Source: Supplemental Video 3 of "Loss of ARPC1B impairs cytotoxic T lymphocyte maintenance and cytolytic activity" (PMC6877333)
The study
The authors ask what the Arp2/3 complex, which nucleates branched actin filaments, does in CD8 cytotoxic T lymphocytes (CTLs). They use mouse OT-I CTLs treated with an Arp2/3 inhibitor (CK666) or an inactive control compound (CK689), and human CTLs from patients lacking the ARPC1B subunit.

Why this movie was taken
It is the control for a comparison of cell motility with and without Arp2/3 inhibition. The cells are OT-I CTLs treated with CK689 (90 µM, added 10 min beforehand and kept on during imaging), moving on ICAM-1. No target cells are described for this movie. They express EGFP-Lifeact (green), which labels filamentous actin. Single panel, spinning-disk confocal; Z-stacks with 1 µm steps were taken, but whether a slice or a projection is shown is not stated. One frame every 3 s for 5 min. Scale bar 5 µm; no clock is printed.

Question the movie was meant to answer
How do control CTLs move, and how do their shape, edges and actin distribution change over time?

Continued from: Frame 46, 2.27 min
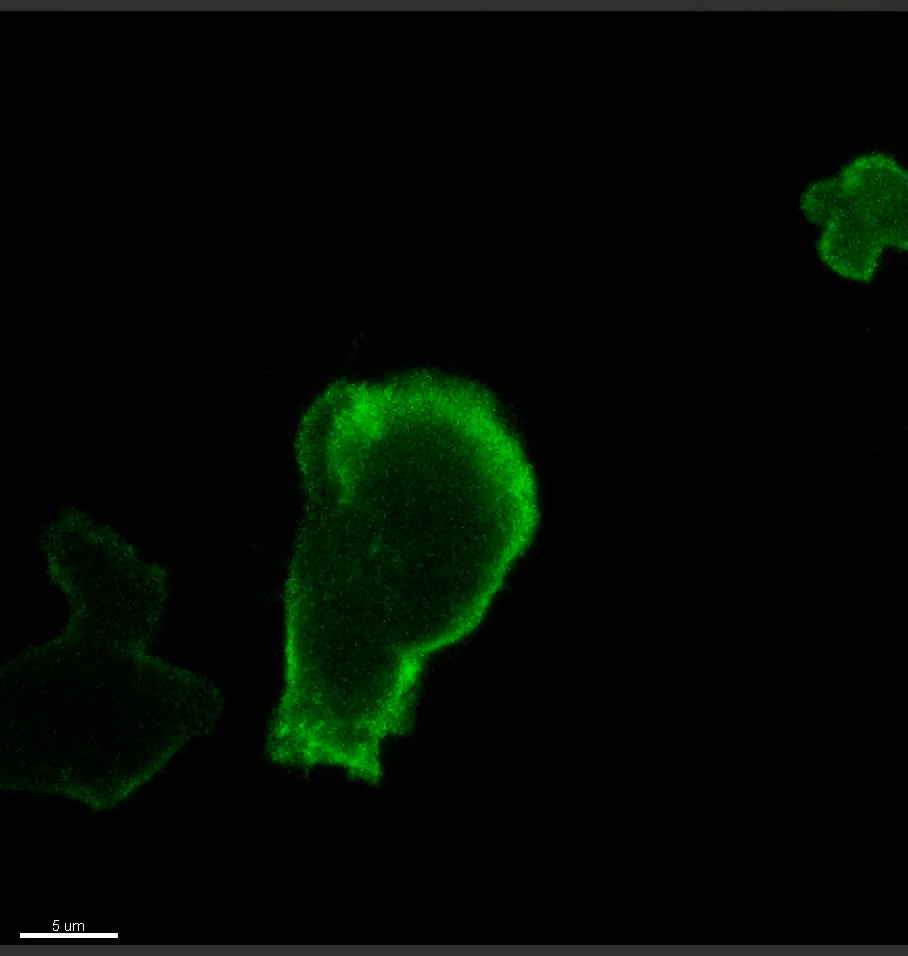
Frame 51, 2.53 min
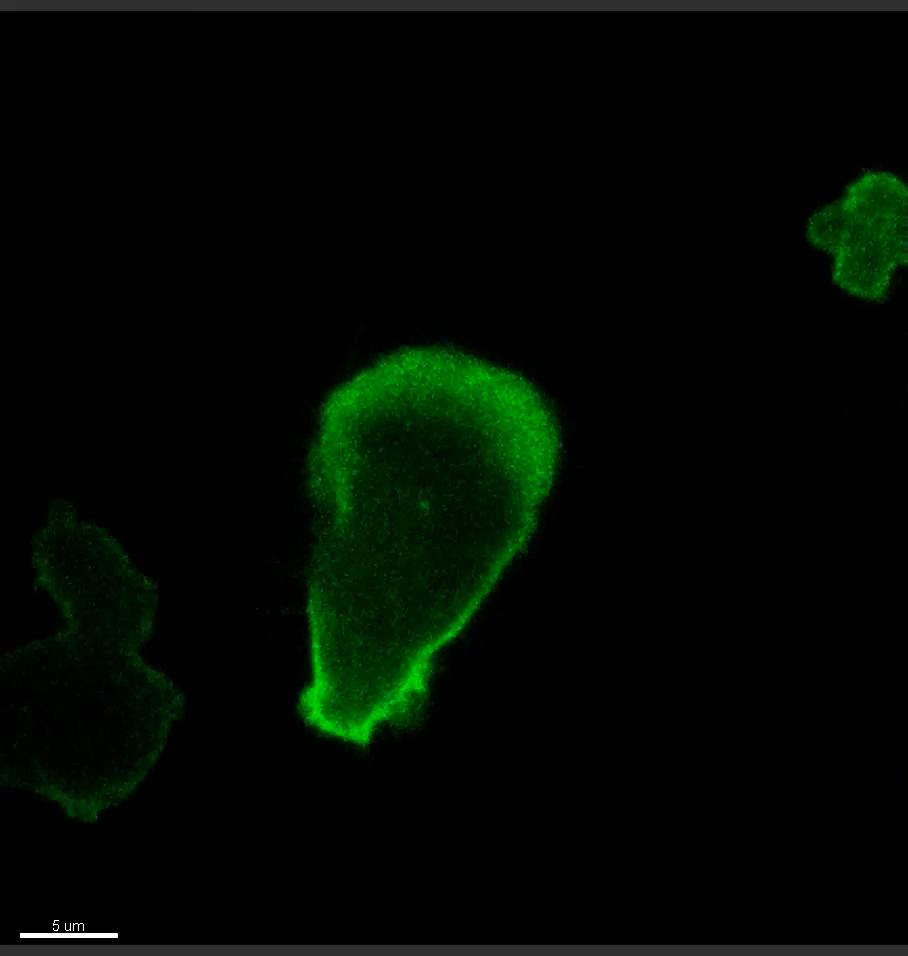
The central CTL is now polarised in the reverse direction, with one broad front and a tapering rear made from its original front. The leading edge advances about 1.3 µm in 15 s (5 µm/min), and its F-actin band, roughly 3 µm deep, becomes a continuous crescent. The old tail survives only as a thin pocket on the old flank: its outer margin draws in about 0.6 µm while the dense arc inside broadens and begins to blend into the crescent. The tail is thus being absorbed by both retraction and filling, probably with new branched network.

The new rear moves forward about 1.8 µm (7 µm/min), outpacing the front, and its end narrows from about 5 to 4 µm, which supports release from ICAM-1. Its F-actin patches condense into a thin, bright rim, suggesting actomyosin contraction, although compaction would also contribute. The notch between the rear and the new front straightens out, giving the tapered shape of a directionally moving cell.

The lower neighbour withdraws its former contact tip by another 2 µm while its newer protrusion keeps its reach, so its redirection holds.

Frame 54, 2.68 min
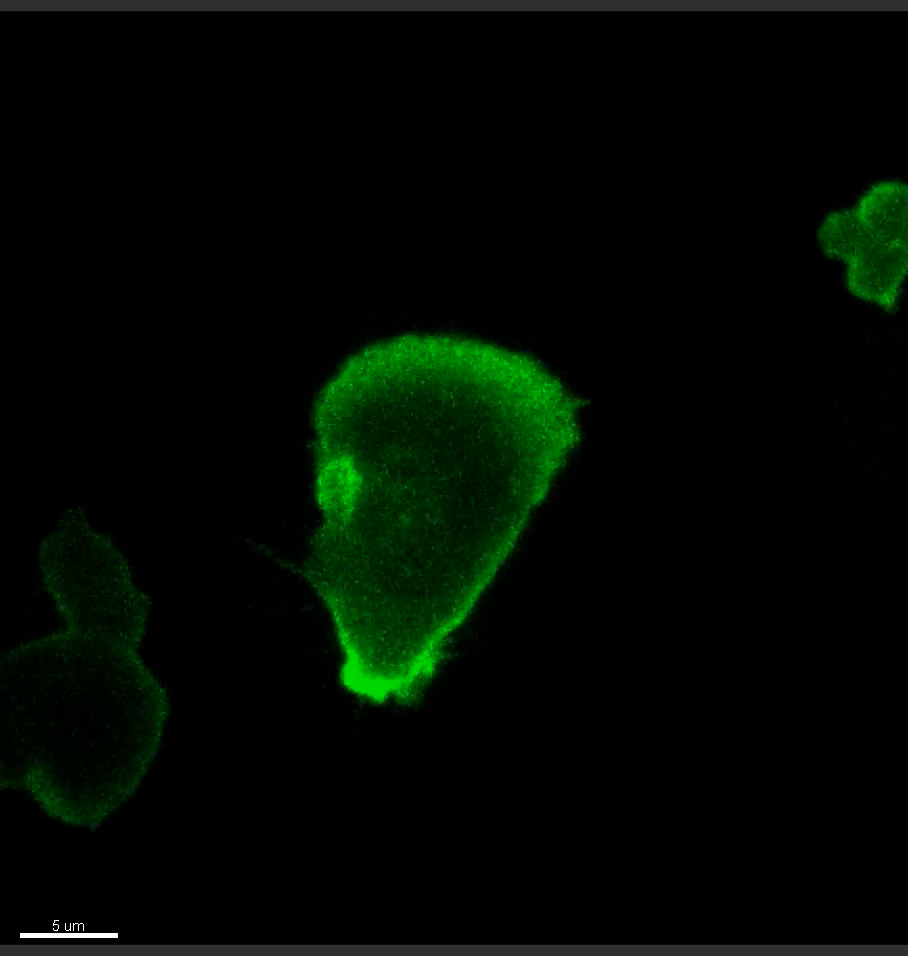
The central CTL is now pulling in its new rear faster than it extends its front. The rear advances about 2.2 µm in 9 s (near 15 µm/min), while the leading edge gains only about 0.6 µm at its crest and 1 µm at its forward corner on the new flank, so the cell shortens by about 1.5 µm. The rear's thin F-actin rim compacts into a dense cap. That fits actomyosin contraction pulling in a former front that has lost much of its ICAM-1 grip. The leading crescent thins from about 3 to 2.5 µm, suggesting slower net assembly there.

On the old flank, a thread nearly 4 µm long sharpens at 2.58 min where only faint traces showed before, and its outer tip then stays fixed over the ICAM-1, as expected of a retraction fibre.

In the same 3 s step an F-actin ring about 4 µm long appears on the old flank, where the last pocket of the old tail lay between its outer margin and the dense arc. It is therefore probably the remnant of that tail, closing as a fold; an endocytic cup is possible. The cell's interior and the lower neighbour brighten in the same step, so a small focus shift probably helped to reveal ring and thread, and the closure may be slower than it looks. The ring shortens to about 3.3 µm and stays behind as the front advances.

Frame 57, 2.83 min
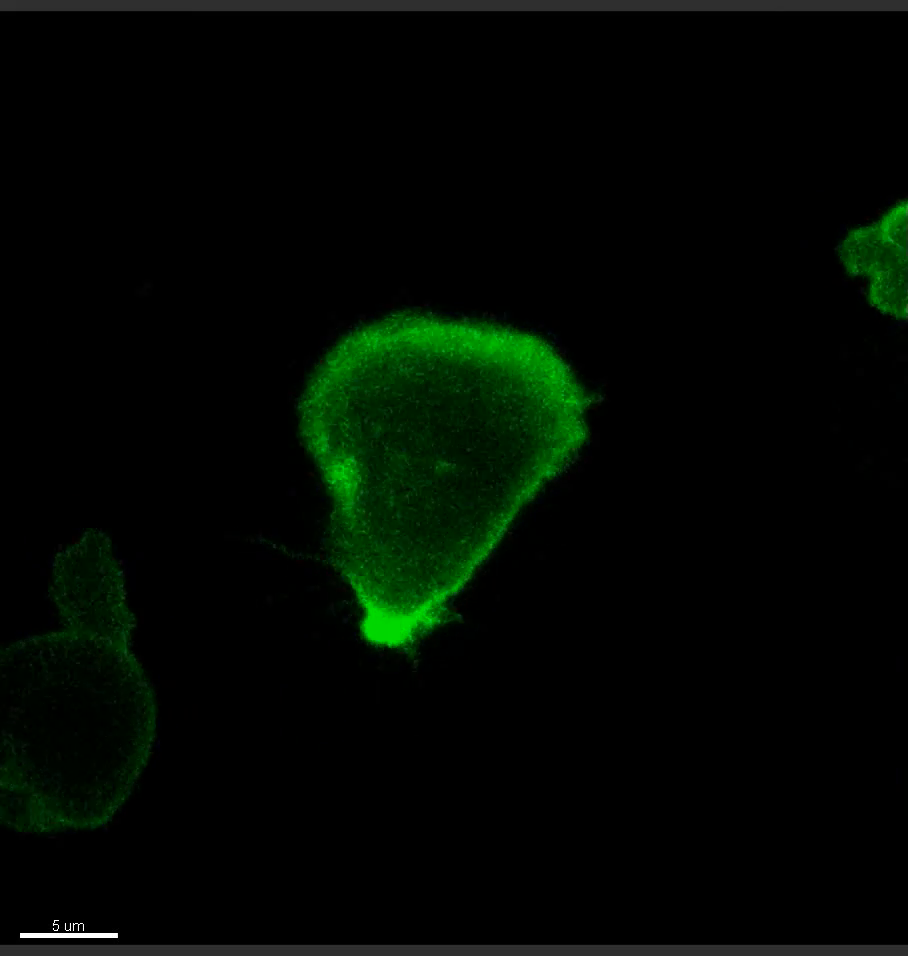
The central CTL is pulling its rear in faster still while its front revives and broadens. The tail advances about 2.7 µm in 9 s (near 18 µm/min) and its F-actin compacts into a rounded knob, supporting contraction of a largely released uropod. Spikes still trail from it, probably the last ICAM-1 attachments. The retraction-fibre reading also strengthens: the thread's outer tip stays put while its base moves away, lengthening it by nearly 1 µm.

The leading edge gains about 1.1 µm (over 7 µm/min), so the slowdown I inferred was brief. The F-actin band now wraps onto the old flank, which stops withdrawing at its forward corner and pushes out about 0.8 µm, consistent with branched assembly spreading there again. The cell becomes shorter and wider.

The F-actin ring shrinks into a solid, fading patch behind that new bulge. This favours a collapsing fold, though a closing endocytic cup could look similar. The lower neighbour withdraws its protrusion about 1 µm.

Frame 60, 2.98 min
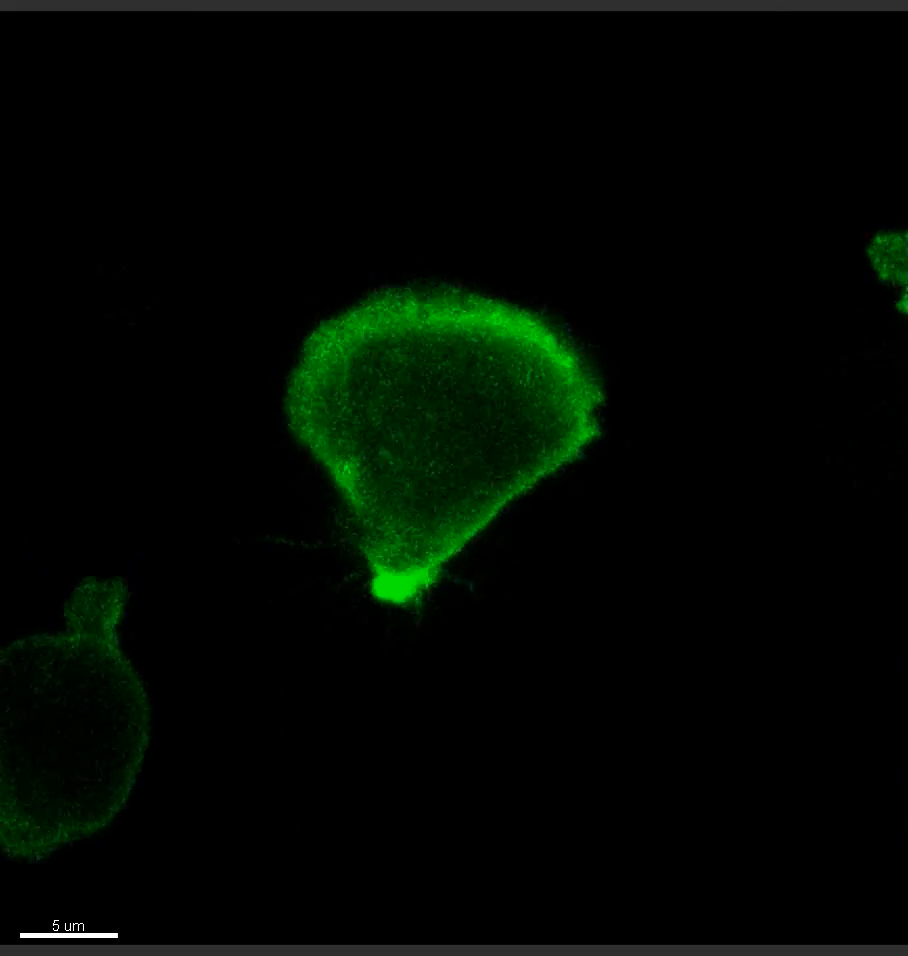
The central CTL is settling into a fan-shaped crawling form, as its broad front speeds up and its contracted rear follows. The leading crest gains about 1.3 µm in 9 s (near 9 µm/min) and both forward corners spread by 0.6–0.8 µm, while the tail comes in steadily by about 2.1 µm (14 µm/min). The cell thus widens to about 16 µm and shortens by nearly 1 µm. The wide arc fits Arp2/3 assembly distributed along one continuous front.

At the crest, a fainter F-actin fringe emerges ahead of a denser inner band, probably a fresh, thin lamellipodium outrunning older, compacted network.

The uropod knob stays compact, and fine spikes radiate from both sides, consistent with retraction fibres. The fading F-actin patch on the old flank hardly moves over the ICAM-1 while the cell passes it, so it may be partly adhesion-anchored; this fits a fold better than a freely carried cup.

The lower neighbour withdraws its protrusion about 2.4 µm while its opposite end extends 1.4 µm, perhaps repolarising.

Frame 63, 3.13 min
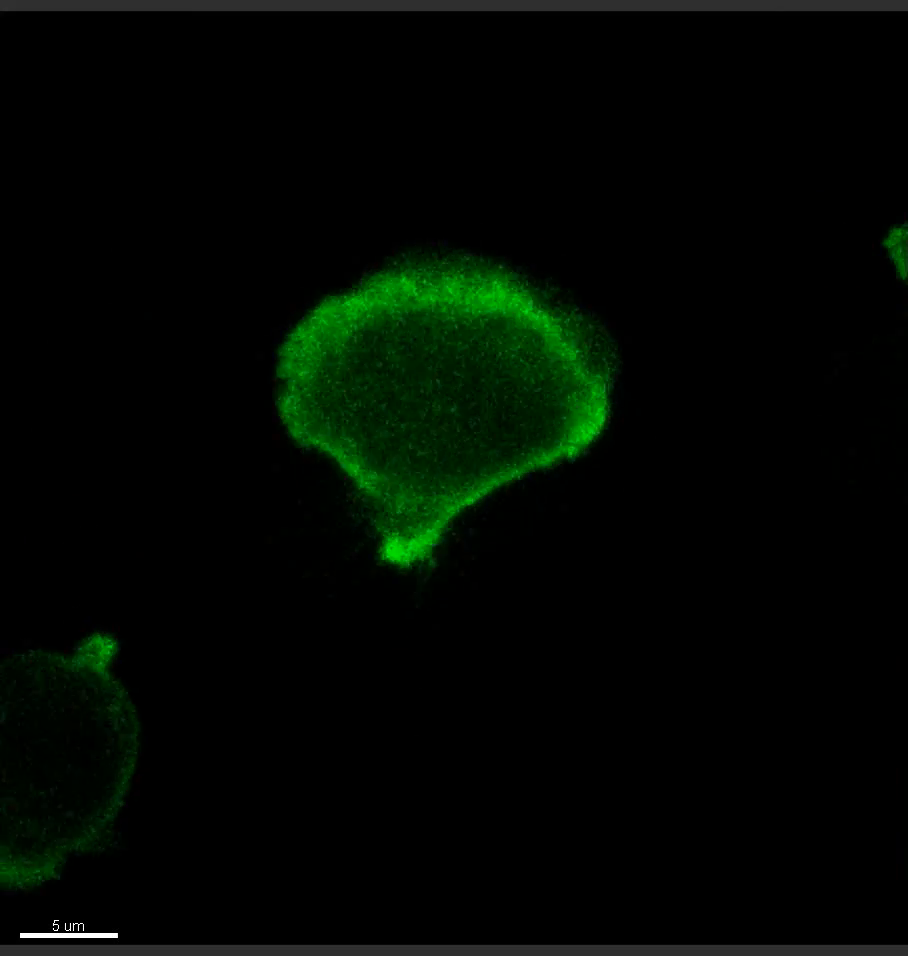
The central CTL is now gliding as a fan with front and rear in step: the crest and the tail each advance about 1.8 µm in 9 s (12 µm/min), so the body moves without shortening further. The front has sped up while the rear has eased from its fastest retraction.

The faint F-actin fringe widens to over a micrometre at the crest and spreads around the new flank's forward corner, ahead of the denser band. That supports a fresh, thin lamellipodium, though a sheet lying partly out of focus would look similar.

Both rear margins bow inward beneath thin F-actin cables as the cell widens to about 17 µm, probably cortex under tension between the spread corners and the tail. The uropod knob shrinks and dims, suggesting filament disassembly, and the old-flank thread fades from view.

The lower neighbour withdraws its protrusion nearly 3 µm to a small, actin-rich knob while its opposite end gains about 1.5 µm, so repolarisation now looks likely.

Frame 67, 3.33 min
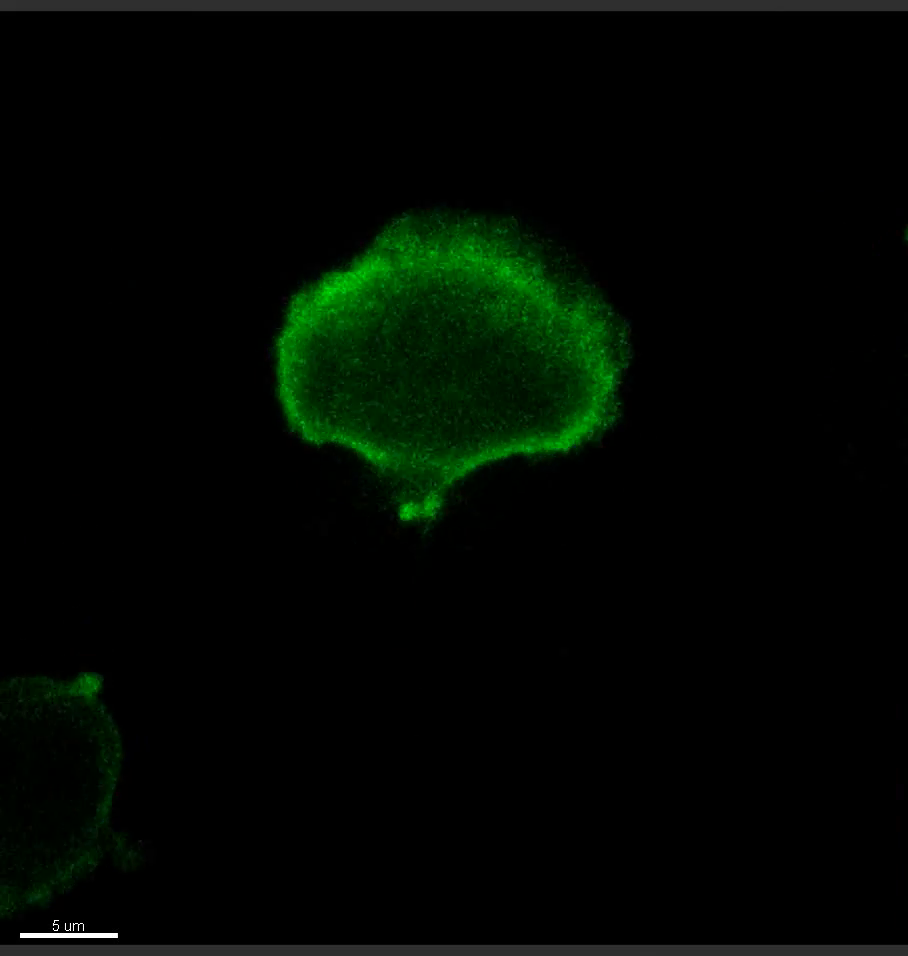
The central CTL keeps gliding as a fan while it renews its leading network: the crest advances about 2 µm in 12 s (10 µm/min) and the tail about 2.3 µm, so the cell's length barely changes.

The fringe widens to about 2 µm and gains F-actin while the inner band thins, supporting a real new lamellipodium over an out-of-focus sheet. Older network is probably being dismantled as Arp2/3-driven assembly continues ahead of it. The renewal is uneven: toward the new flank the fringe fills in and blurs into the band, but toward the old flank it ends at a step, where the slower edge keeps a compact band.

The rear corners hardly move while the uropod is drawn toward them, flattening the rear beneath taut F-actin cables. The knob shrinks and splits into two foci, suggesting further disassembly and perhaps separate remaining attachments.

The lower neighbour's whole body now moves away, its shrinking knob trailing as a rear, which confirms repolarisation. A faint stub left at its side stays put, probably a residual adhesion.

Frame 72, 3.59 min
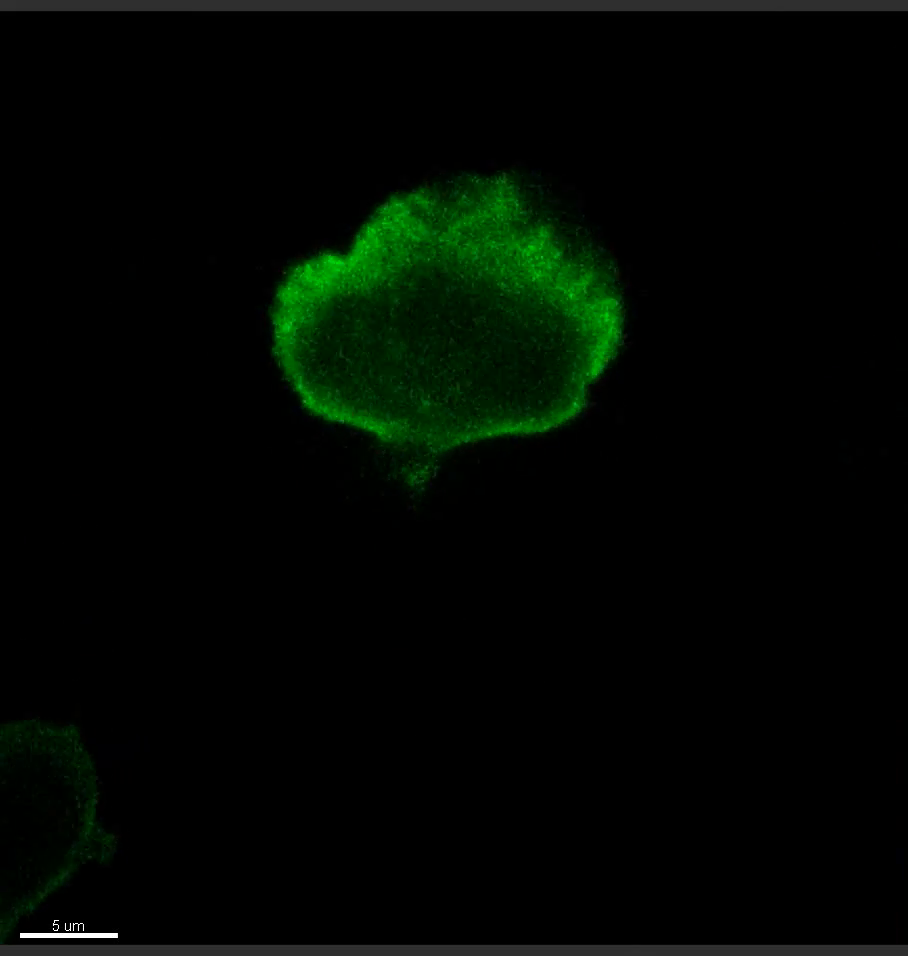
The central CTL keeps gliding, but its smooth fan is breaking up into separately advancing lobes. The crest gains about 1.9 µm in 15 s (7–8 µm/min, slower than before). The distinct inner band dissolves by about 3.48 min into one F-actin mesh roughly 4 µm deep, so the fringe has matured into the main network. Coarse ridges and a ragged rim then appear, probably from uneven Arp2/3-driven assembly or ruffling.

Toward the old flank, the step sharpens into a notch because its edge lags while the crest and the actin-rich corner push past it. Toward the new flank, a faint fringe again lies ahead of the dense network, suggesting another round of renewal.

The rear margin advances 1–1.5 µm and straightens into a nearly continuous cortical cable. The uropod's two foci fade to a faint stub behind it; the uropod is either losing F-actin or lying partly outside the focal plane, and its fading alone does not show that it is being reabsorbed.

The lower neighbour absorbs its trailing knob. Its side stub holds until about 3.48 min, then draws in about 1 µm, consistent with adhesion release.

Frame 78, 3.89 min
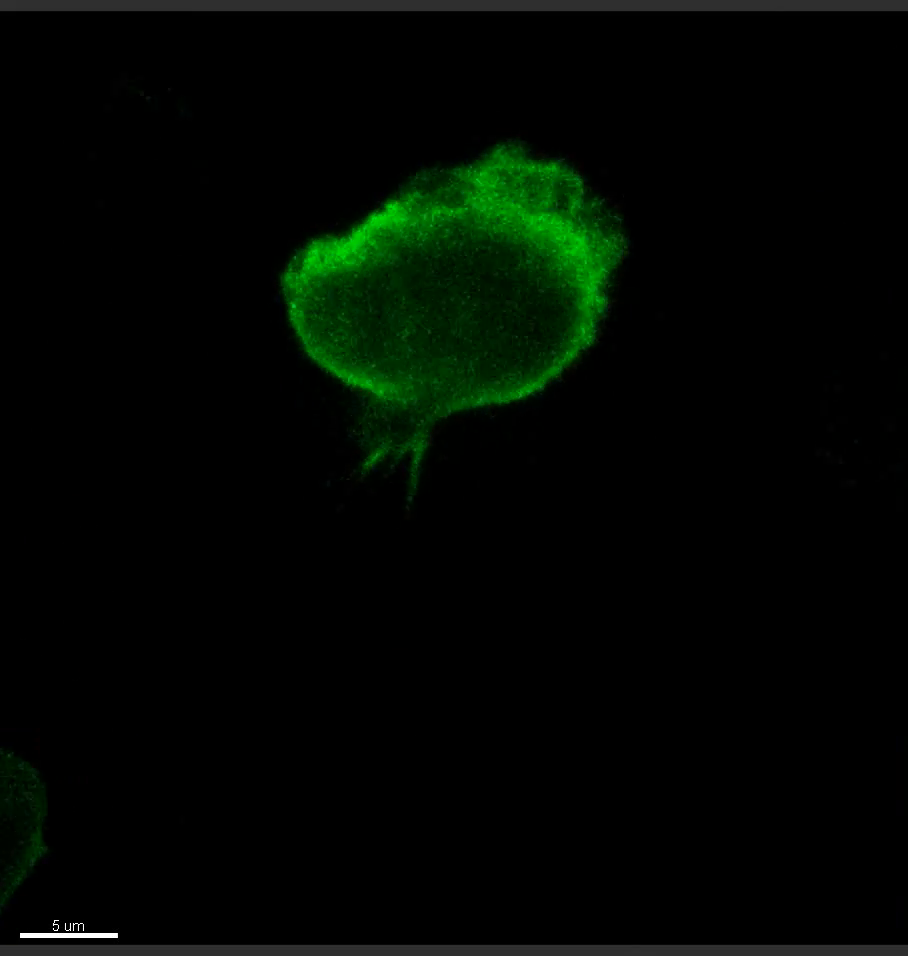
The central CTL keeps crawling, but its body is catching up with a slowing, ruffled front. The crest gains about 1.6 µm in 18 s (5 µm/min) and the rear about 1.8 µm, while the actin-poor interior, probably the nucleus, moves up about 2.5 µm. The F-actin mesh separates into a dense band hugging the interior and a thinner, uneven sheet ahead. Toward the new flank, actin-rich ridges curve around dimmer patches there, probably ruffles folding where assembly outpaces adhesion; macropinocytic cups are possible. The old-flank notch shallows as its edge catches up about 1 µm while the neighbouring lobe stalls.

The uropod persists: at 3.74 min, within one 3 s step, its faint stub gives way to several F-actin spikes. The cell interior brightens in the same step, so a focus shift probably revealed spikes that were already there; sudden growth is less likely. The longest spike's tip then stays nearly fixed while the body advances, leaving it about 4 µm long, consistent with an ICAM-1-anchored retraction fibre.

The lower neighbour moves away about 2.5 µm and draws in most of its side stub.

